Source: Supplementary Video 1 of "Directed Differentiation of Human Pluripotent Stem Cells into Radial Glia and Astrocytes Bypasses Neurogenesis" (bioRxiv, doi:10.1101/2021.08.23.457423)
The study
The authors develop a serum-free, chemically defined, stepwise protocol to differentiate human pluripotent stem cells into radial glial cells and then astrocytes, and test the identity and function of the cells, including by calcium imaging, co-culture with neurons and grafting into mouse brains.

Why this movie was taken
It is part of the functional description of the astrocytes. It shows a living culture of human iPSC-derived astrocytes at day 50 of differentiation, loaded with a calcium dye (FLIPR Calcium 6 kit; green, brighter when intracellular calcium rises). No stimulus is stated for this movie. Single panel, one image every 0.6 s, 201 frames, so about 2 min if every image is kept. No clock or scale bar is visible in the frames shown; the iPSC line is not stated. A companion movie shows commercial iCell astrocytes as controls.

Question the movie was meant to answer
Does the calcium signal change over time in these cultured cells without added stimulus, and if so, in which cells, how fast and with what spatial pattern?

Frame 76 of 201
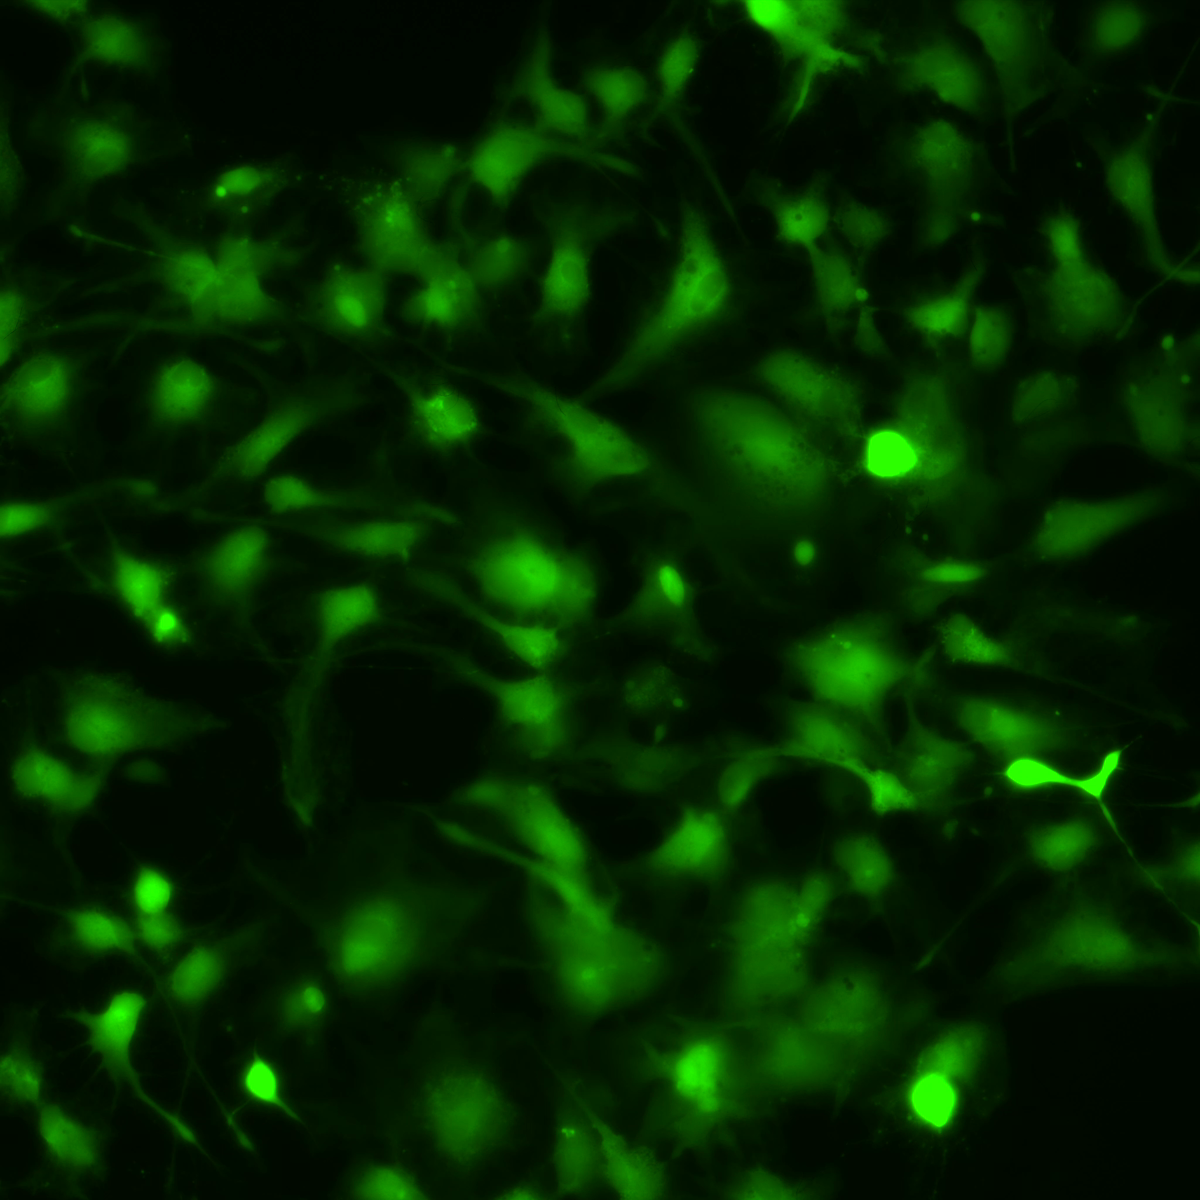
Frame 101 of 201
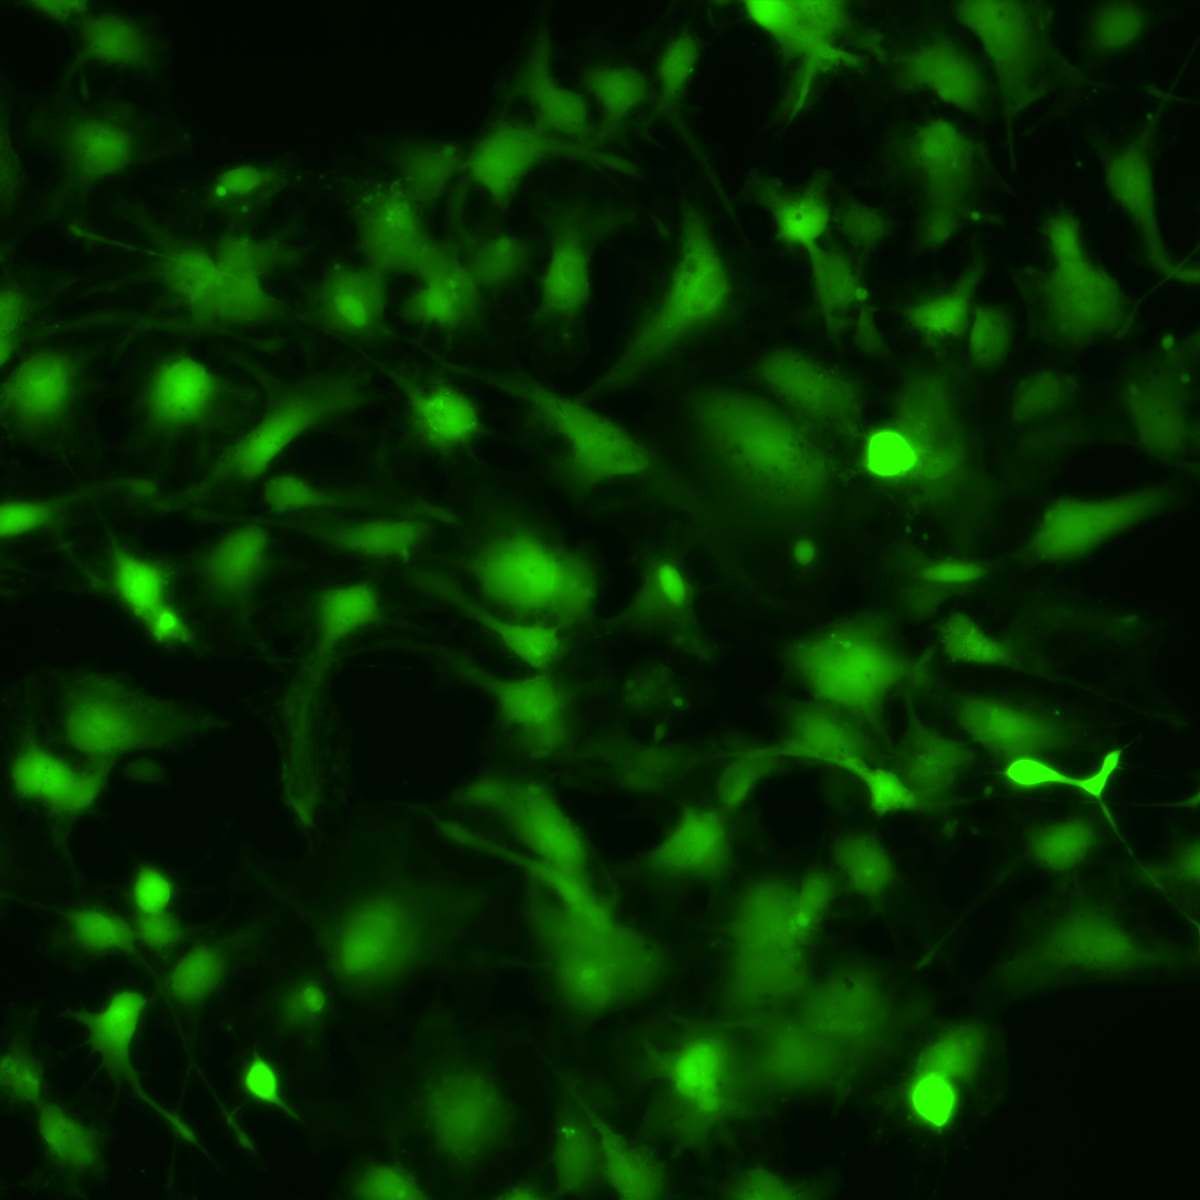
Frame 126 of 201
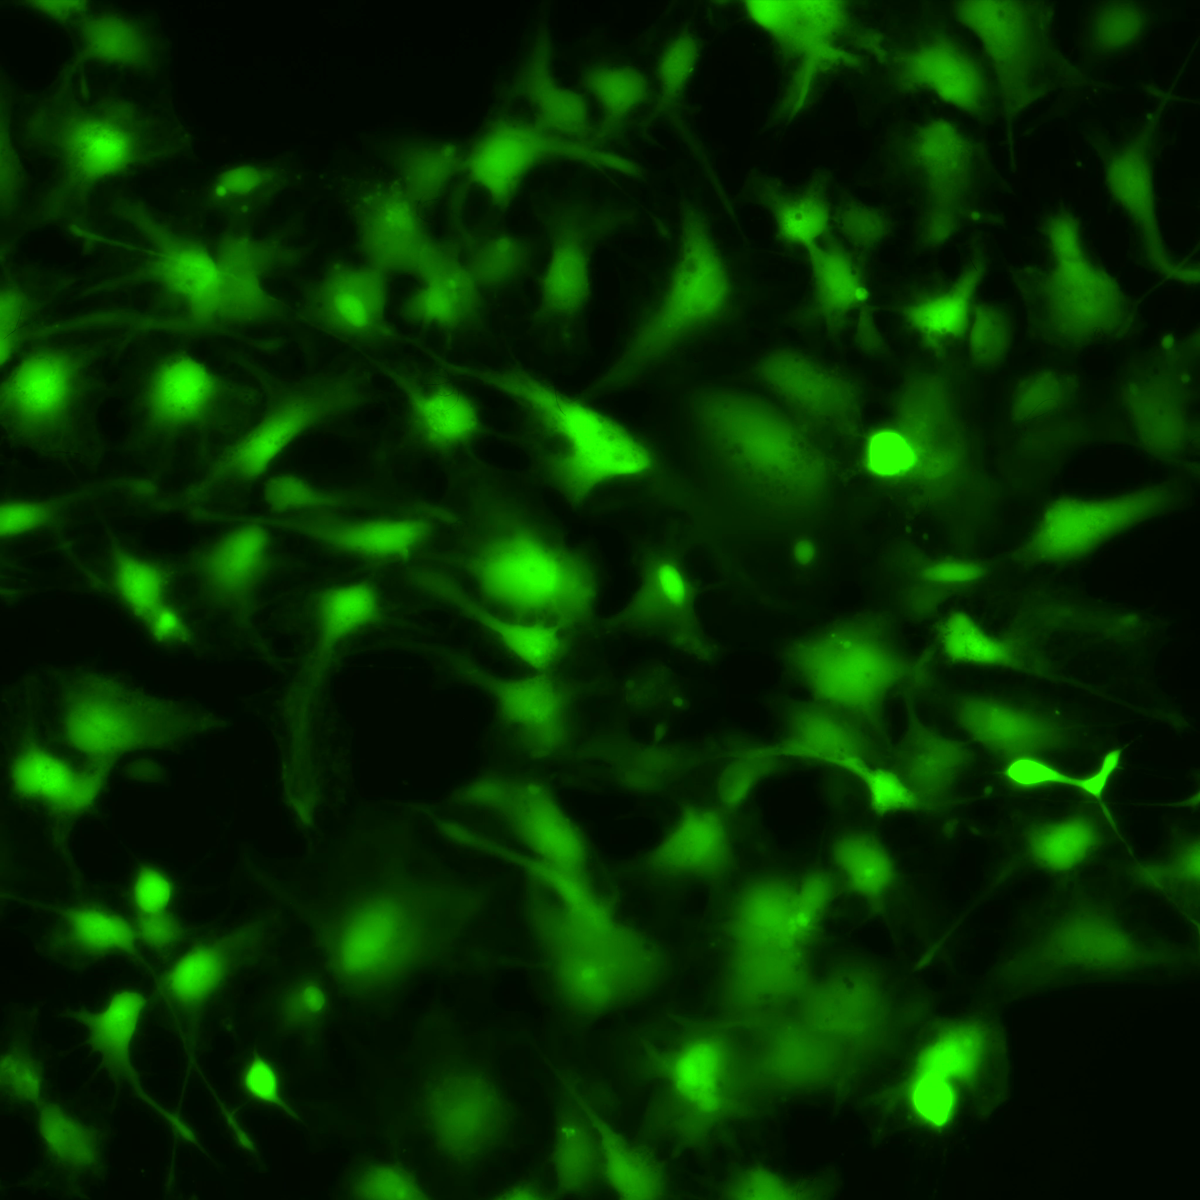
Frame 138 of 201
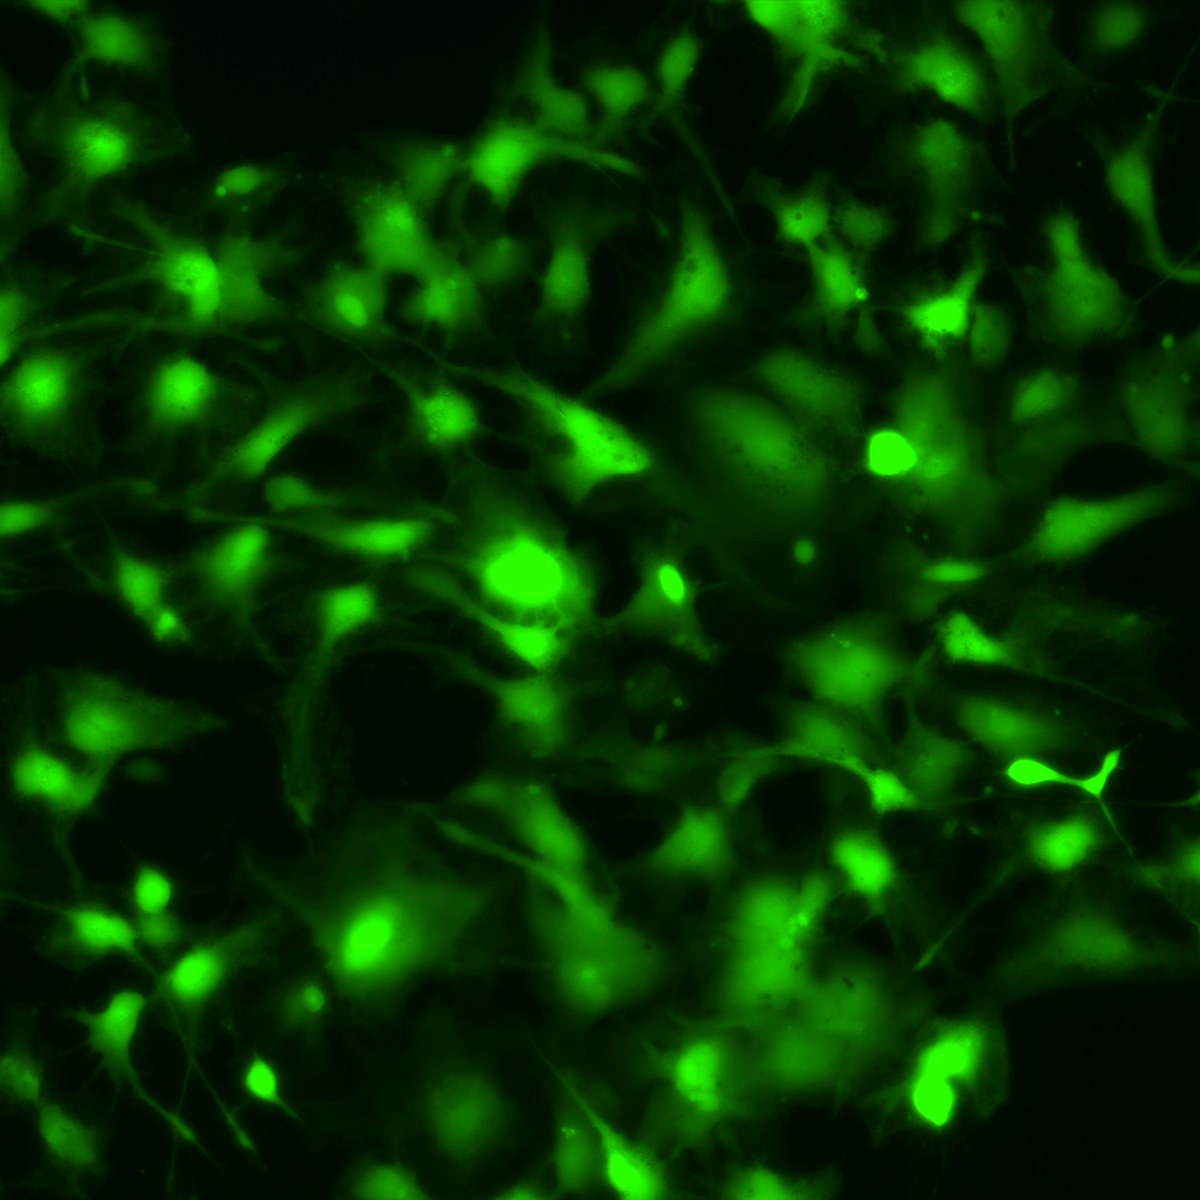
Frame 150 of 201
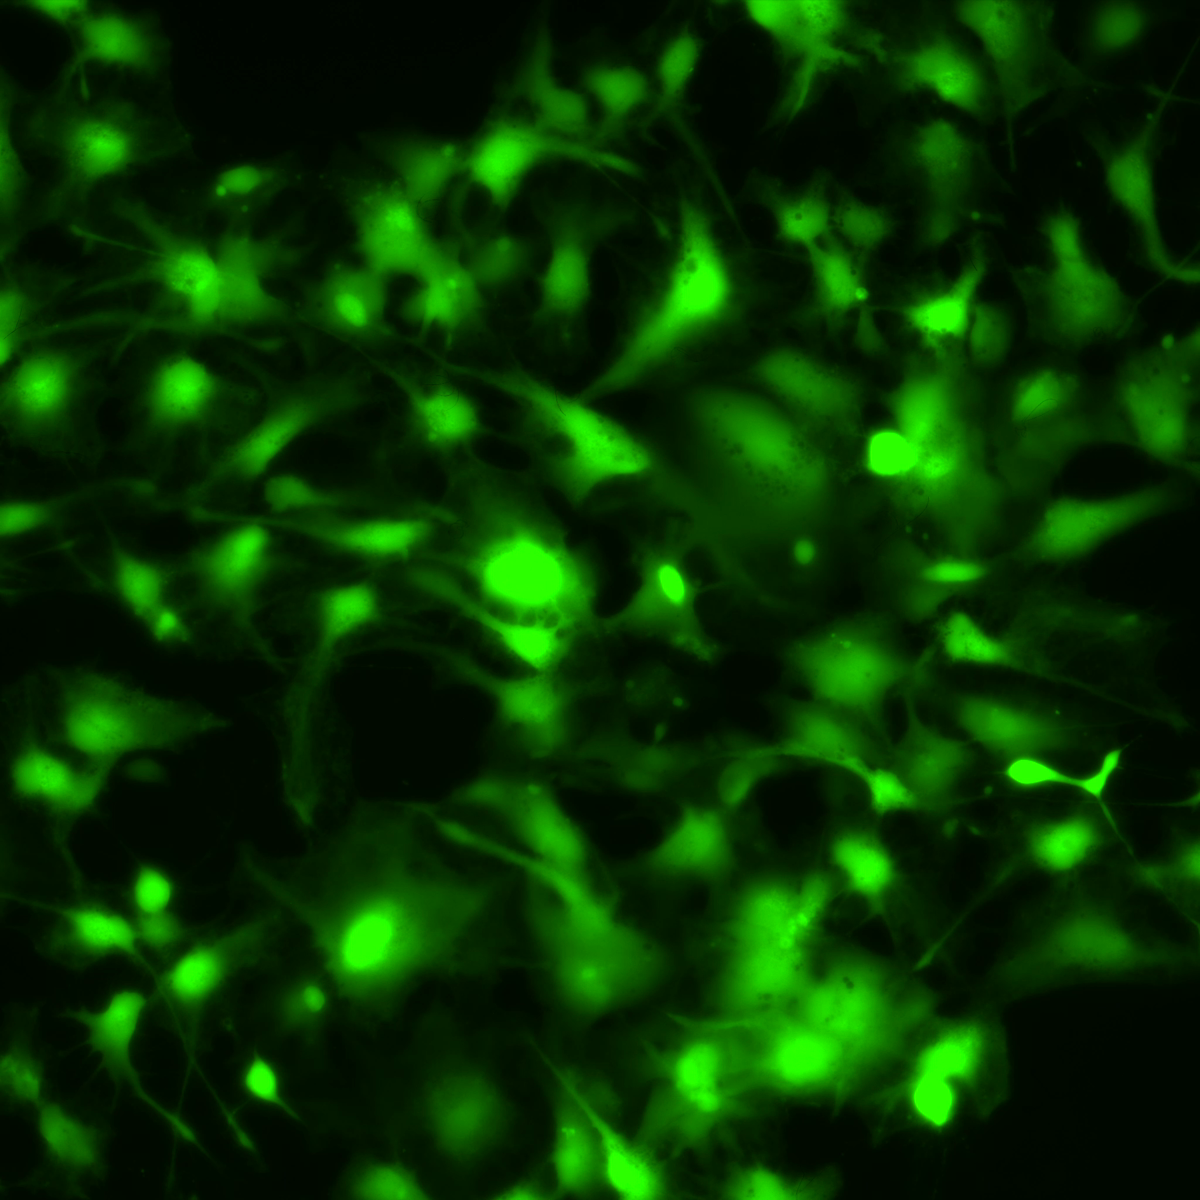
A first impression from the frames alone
One slow rise per cell builds up across the culture after a quiet first 40 s, with the flanks leading the lower centre. Seen: about 40 s of quiet, then staggered single rises in most cells. Half-rise times are about 74 s (median) on the flanks and about 97 s in the lower centre, with no travelling front. Inference: one rise per cell after a long, place-dependent delay looks more like a response to something slowly accumulating (light dose, released ATP, temperature or medium change after handling) than steady random spontaneous activity. If illumination were strongest mid-field, as is common, light dose alone should recruit the centre first, so the flank lead may favour a diffusing factor or regional excitability. The real illumination profile is unknown. If the cause is light or handling, 'spontaneous' is the wrong word.

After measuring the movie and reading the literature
Astrocyte calcium rises begin after recording starts
In two movies of cultured human astrocytes described as spontaneously active, almost no cell brightens for the first 20 to 35 seconds and then most brighten, usually once, so the start of imaging or recent handling may have set them off, although neither cause was tested.

What started these calcium rises was not tested: there is no dark wait, light series, temperature record or blocker. The only stand-in for light dose that I could measure, how fast each cell loses signal, went against light.

What is seen is firm. Calcium rises without a stimulus are often shown as a sign that stem-cell-derived astrocytes work. In this movie 107 of 128 cell regions brighten by more than 20%, but none of 128 rises before 20 s and only one before 38 s, even when every rise above 5% is counted from the first frame. Transients inserted early were always recovered.

The companion movie of commercial astrocytes repeats the pattern: 1 of 196 rises before 20 s, then 25 and 34 events in the next two 10 s bins (20% threshold). Rises are mostly single. None of 107 responders rises again in the main movie, though only one is followed for a minute; in the companion 2 of 165 re-rise after their largest peak, with 83 followed for a minute. Counting all rises, 26 of 196 companion cells have two or more at 5% and 4 at 20%.

Two quiet starts suggest a clock set near the first frame, but the statistics deserve care. Neighbours start together in both movies, so cells are not independent. With only nine independent areas, a constant rate is unlikely for the main movie (p=0.034) and acceptable for the companion (p=0.71). The companion's onset rate also stays fairly flat after 20 s, not the continued climb expected of something accumulating.

The regional claim is weaker. The sides lead the lower middle by about 19 s (p=0.037 with clustering kept, regions picked afterwards), and this is absent in the companion. No front crosses the field. Local clustering is enough, and agrees with the authors' remark about spreading.

Light remains my leading guess for the clock, at about 40%: signal falls from near the start, and cultured retinal glia can need 20 s of blue light before calcium rises. Handling or cooling is close behind, and ordinary spontaneous activity with a chance or trimmed quiet start is possible. The paper reports slow, spontaneous, spreading transients but gives no timing in the passages read; its calcium plot is from another instrument and age. Related cells filmed under deliberately low light repeat.

Waiting minutes in the dark after placement, filming at several light levels, then filming a fresh field would decide. A delay that shortens with light implicates light; one that vanishes after waiting implicates handling.

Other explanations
1. Handling or temperature change before frame 1 (about 30%). For: start-locked, nearly one-shot, and the initial decline could be the tail of an earlier response. Mean signal in Fig. 4l also creeps up about 6-9% over 200 s before any addition, but on another instrument and day-30 cells. Against: requires a similar delay after placement in both movies; untested.
2. Steady spontaneous activity with local coupling (about 25%). For: the authors' reading; neighbours cluster in both movies; movie 2's onset rate is near constant after 20 s and the nine-area test does not exclude it there; iPSC astrocytes elsewhere are spontaneously active. Against: quiet start in both movies, few repeats. Clips may have been chosen or trimmed to begin quiet.
3. A factor diffusing in from the flanks (under 5%). Against: no front, order absent in movie 2. Local clustering suffices.
4. Lamp, gain or focus artefact: rejected as main cause, since rises near 80% are staggered between cells while non-responders fall. Movie 2 has one 9% all-cell step at frame 153-154, removed before analysis.
5. Compression hiding early events: affects about the first 8 frames; rejected for 35 s.

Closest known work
NEAREST: PMC6706981 (opened in part): cultured chick Mueller glia raise calcium after a 20 s blue pulse, not after 10 s. Same: glia, slow response needing sustained light. Differs: opsin-based, retina, brief pulse, a subpopulation.
PMC8834281 (opened in part): iPSC astrocytes with spontaneous waves passing to neighbours, light kept low 'to avoid phototoxicity', inter-spike intervals measured. Same: cell type and label. Differs: repeats; no quiet start described in the passages read.
PMC5640625 (opened in part): mechanically started astrocyte waves at 9-23 um/s through gap junctions and ATP. Same: local coupling. Differs: point source with a front.
PMC13186902 (opened in part): spontaneous activity in iPSC astrocytes, reduced by stretch. No start-locked delay in the passages read.
PMC8718804 (opened in part): imaging light alters motility, not calcium.
LEFT AS NEW: only the measured quiet start and delayed recruitment in two iPSC-astrocyte movies. Light- or handling-evoked glial calcium as such is not new. Ten keyword searches of PMC titles and abstracts found no report of it, which is not proof of absence.

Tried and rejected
Field-wide front: plane R2 0.07 and 0.17. Single source: onset against distance from the earliest cells gives mixed signs. Signal loss as light dose: no link, or opposite sign. Baseline brightness: no link. Edge lead: rho with distance from centre -0.25 in the main movie, 0.03 in movie 2. Movie 2 instead has its own gradients (x rho 0.28, y rho -0.30). Its decline-timing rho of 0.60 partly reflected early risers inside the window; it is 0.39 with a pre-onset window. Response threshold and start of search: quiet start unchanged.

